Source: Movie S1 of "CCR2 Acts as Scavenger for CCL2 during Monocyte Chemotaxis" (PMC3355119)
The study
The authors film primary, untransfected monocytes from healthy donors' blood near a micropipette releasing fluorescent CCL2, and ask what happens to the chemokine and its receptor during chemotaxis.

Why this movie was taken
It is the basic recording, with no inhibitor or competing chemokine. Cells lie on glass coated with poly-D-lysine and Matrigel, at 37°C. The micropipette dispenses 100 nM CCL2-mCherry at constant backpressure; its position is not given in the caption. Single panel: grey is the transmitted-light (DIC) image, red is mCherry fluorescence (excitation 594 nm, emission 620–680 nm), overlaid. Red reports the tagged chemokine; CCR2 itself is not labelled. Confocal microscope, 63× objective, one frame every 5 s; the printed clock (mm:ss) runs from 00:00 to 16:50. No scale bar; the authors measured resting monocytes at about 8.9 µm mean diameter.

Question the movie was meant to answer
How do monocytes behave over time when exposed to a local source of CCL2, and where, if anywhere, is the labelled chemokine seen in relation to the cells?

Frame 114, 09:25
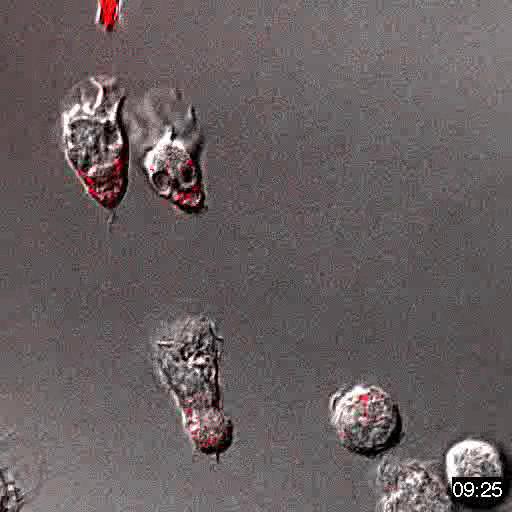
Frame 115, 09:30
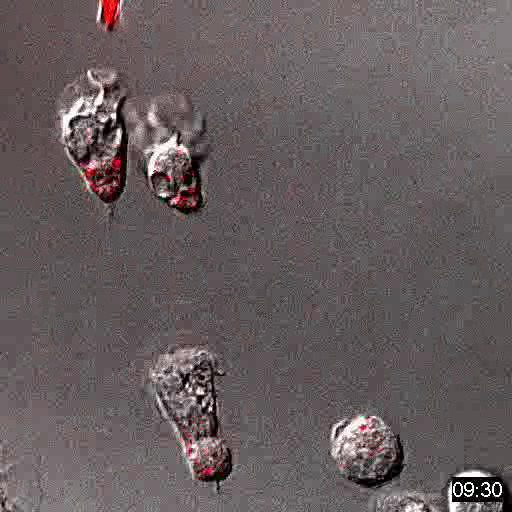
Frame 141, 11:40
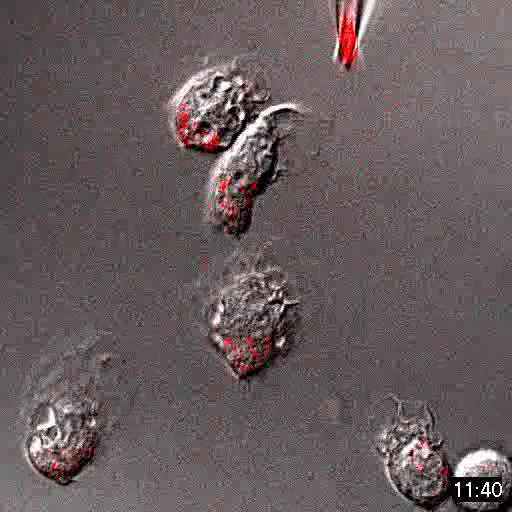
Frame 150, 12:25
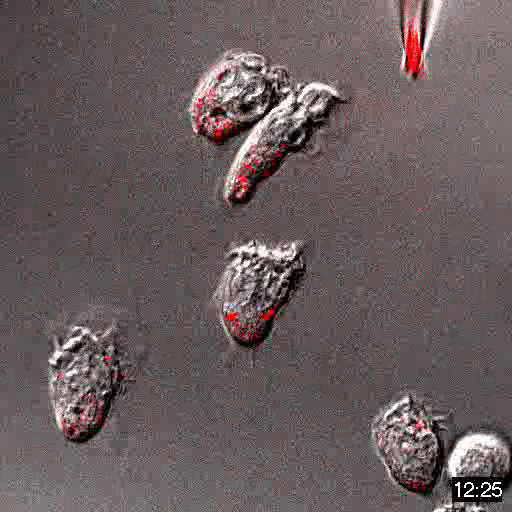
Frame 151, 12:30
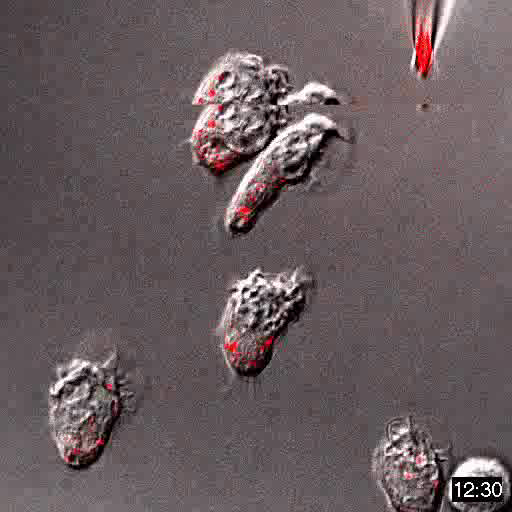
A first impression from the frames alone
Internal-looking CCL2 store relocates to the new rear when the cell turns. Seen: CCL2-mCherry clumps fill the old rear point at 09:25-10:05. As the cell rounds and builds a front on the new source-facing side (10:30-11:30), the clumps lie opposite that new front. Known: CCR2 can internalize ligand, and in polarized leukocytes organelles are placed by the microtubule organizing centre and by actomyosin. Inference: the same ligand compartments may be repositioned with the polarity axis rather than left where they formed, which would make them a readout of polarity or a possible memory of the old direction. The alternatives are that the cell rebuilt its front around a stationary store, or that the rear was labelled afresh. If the label moves before the new front forms, it could take part in repolarizing; if after, it is cargo.

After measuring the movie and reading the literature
Swallowed chemokine ends behind turning monocytes
In three of three white blood cells measured in this movie, the attractant they had already swallowed ended up roughly behind them after they turned toward a moved source, as the paper already reports for its own source moves; how it gets there is not settled.

First, what went against me. My earlier account, a front rebuilt around a stationary store, needed testing in more cells. I ran it in the neighbour (B) and the lower cell (C), and it failed in both. Between frames 124 and 130 the label moved 10-11 px on the glass in cell A while its nucleus moved 27, but 23 against 16 px in B and 51 against 23 px in C. It holds in 1 of 3 cells, and even there the landmark drifts by about 10 px.

What survives is simpler. Monocytes crawling toward CCL2 carry swallowed chemokine as bright spots behind the nucleus. The pipette moves sideways at frames 118-120 and 131-135. In A the source direction turns from about 85° to about 28° and the label angle from about -72° to about -125°. In B the label goes from -52° to -126° and in C from -69° to -129°. So in 3 of 3 cells the store ends roughly opposite the source. C first swings the wrong way, at frames 132-134.

The mechanism is untested. In A, front and label turn within 7 s of each other (half-times 125.6 and 126.9), less than the error, so neither order is established. The red pattern persists from frame to frame but loses identity by 20-40 s, and total red dips and recovers, so new uptake may contribute. Nothing filmed separates microtubule transport, myosin contraction or passive rearrangement. The movie gives no evidence that the label directs the turn or stores a memory of direction.

Among the other movies, one of two S7 cells changes label side after the pipette is moved across it; the other only scatters. Unpolarized pertussis-toxin cells show no consistent rear label by eye. No turn was tracked in S9 or S3.

The source paper already states the finding: endosomes gather at the rear, and after the gradient is reversed relocate "to the rear of the newly re-polarized cell", repeatedly, with arrows in Fig 6. Fig 2 prints the 11:40 frame of this event; Fig 8 adds speed but no label position. Other opened papers show axis flipping in monocytes (PMC2855346), the organizing centre behind the T-cell nucleus (PMC2808253), and late myosin relocation in reversing neutrophil-like cells (PMC8595366).

The observation is therefore sound and already published. All that remains is a set of angles and displacements from three cells, measured on overlay pixels with hand-placed centres, whose routes disagree.

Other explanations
(1) Front rebuilt around a stationary store, then towing. For: A, 10-11 v 27 px in 30 s. Against: B 23 v 16 px and C 51 v 23 px, where the label moves more than the body. About 15% as a general rule.
(2) Active transport with the organizing centre or actomyosin. For: in T cells the centre sits behind the nucleus in the uropod (PMC2808253); in B and C the label moves more than the body, though rear retraction would also do this. No marker or inhibitor of these was filmed; untested. About 35%, overlapping the best explanation.
(3) Fresh labelling at the new rear with loss of old spots. For: dip and recovery of red, pattern identity lost by 40 s. Against: A's red mass never vanishes. About 20% as main cause.
(4) Push by the touching neighbour, focus or compression. For: A and B touch. Against: C is not in contact with them and ends the same way. About 8%.
(5) Label drives repolarization or stores memory. Against: no sign that label precedes front in the one cell timed; the 7 s gap cannot exclude it. About 3%.

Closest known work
Nearest: PMC3355119 (source, opened). Same: loaded endosomes relocate to the new rear after the source moves. Differs: no angles, timing or glass-frame displacements in what I read.
PMC2855346 (opened by keyword): same group; monocytes flip their axis and form a front at the old uropod; no ligand-store tracking in the passages read.
PMC2808253 (opened by keyword): T-cell organizing centre behind the nucleus; possible mechanism, not ligand.
PMC8595366 (opened by keyword): in optogenetic reversals of neutrophil-like cells, direction flips before Cdc42 polarity and myosin follows later; different marker.
PMC2671458, PMC3131241 (abstracts only): flotillins in the uropod.
Left as new: only descriptive numbers for three cells, with inconsistent routes.

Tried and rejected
Stationary store as the general account: tested in B and C and failed. Label angle about the mask centroid: neighbour leaked into the mask. Edge-distance front angle: noisy near the neighbour. Resting-cell registration alone: failed at large jumps, re-measured on other cells. Single-spot tracking: identity lost by 20-40 s. S7 middle cell as a second clean reversal: not seen. Label leading the front: no sign, but 7 s is below the error. Not possible here: raw red channel, 3D, nuclear or microtubule marker, nocodazole or blebbistatin.

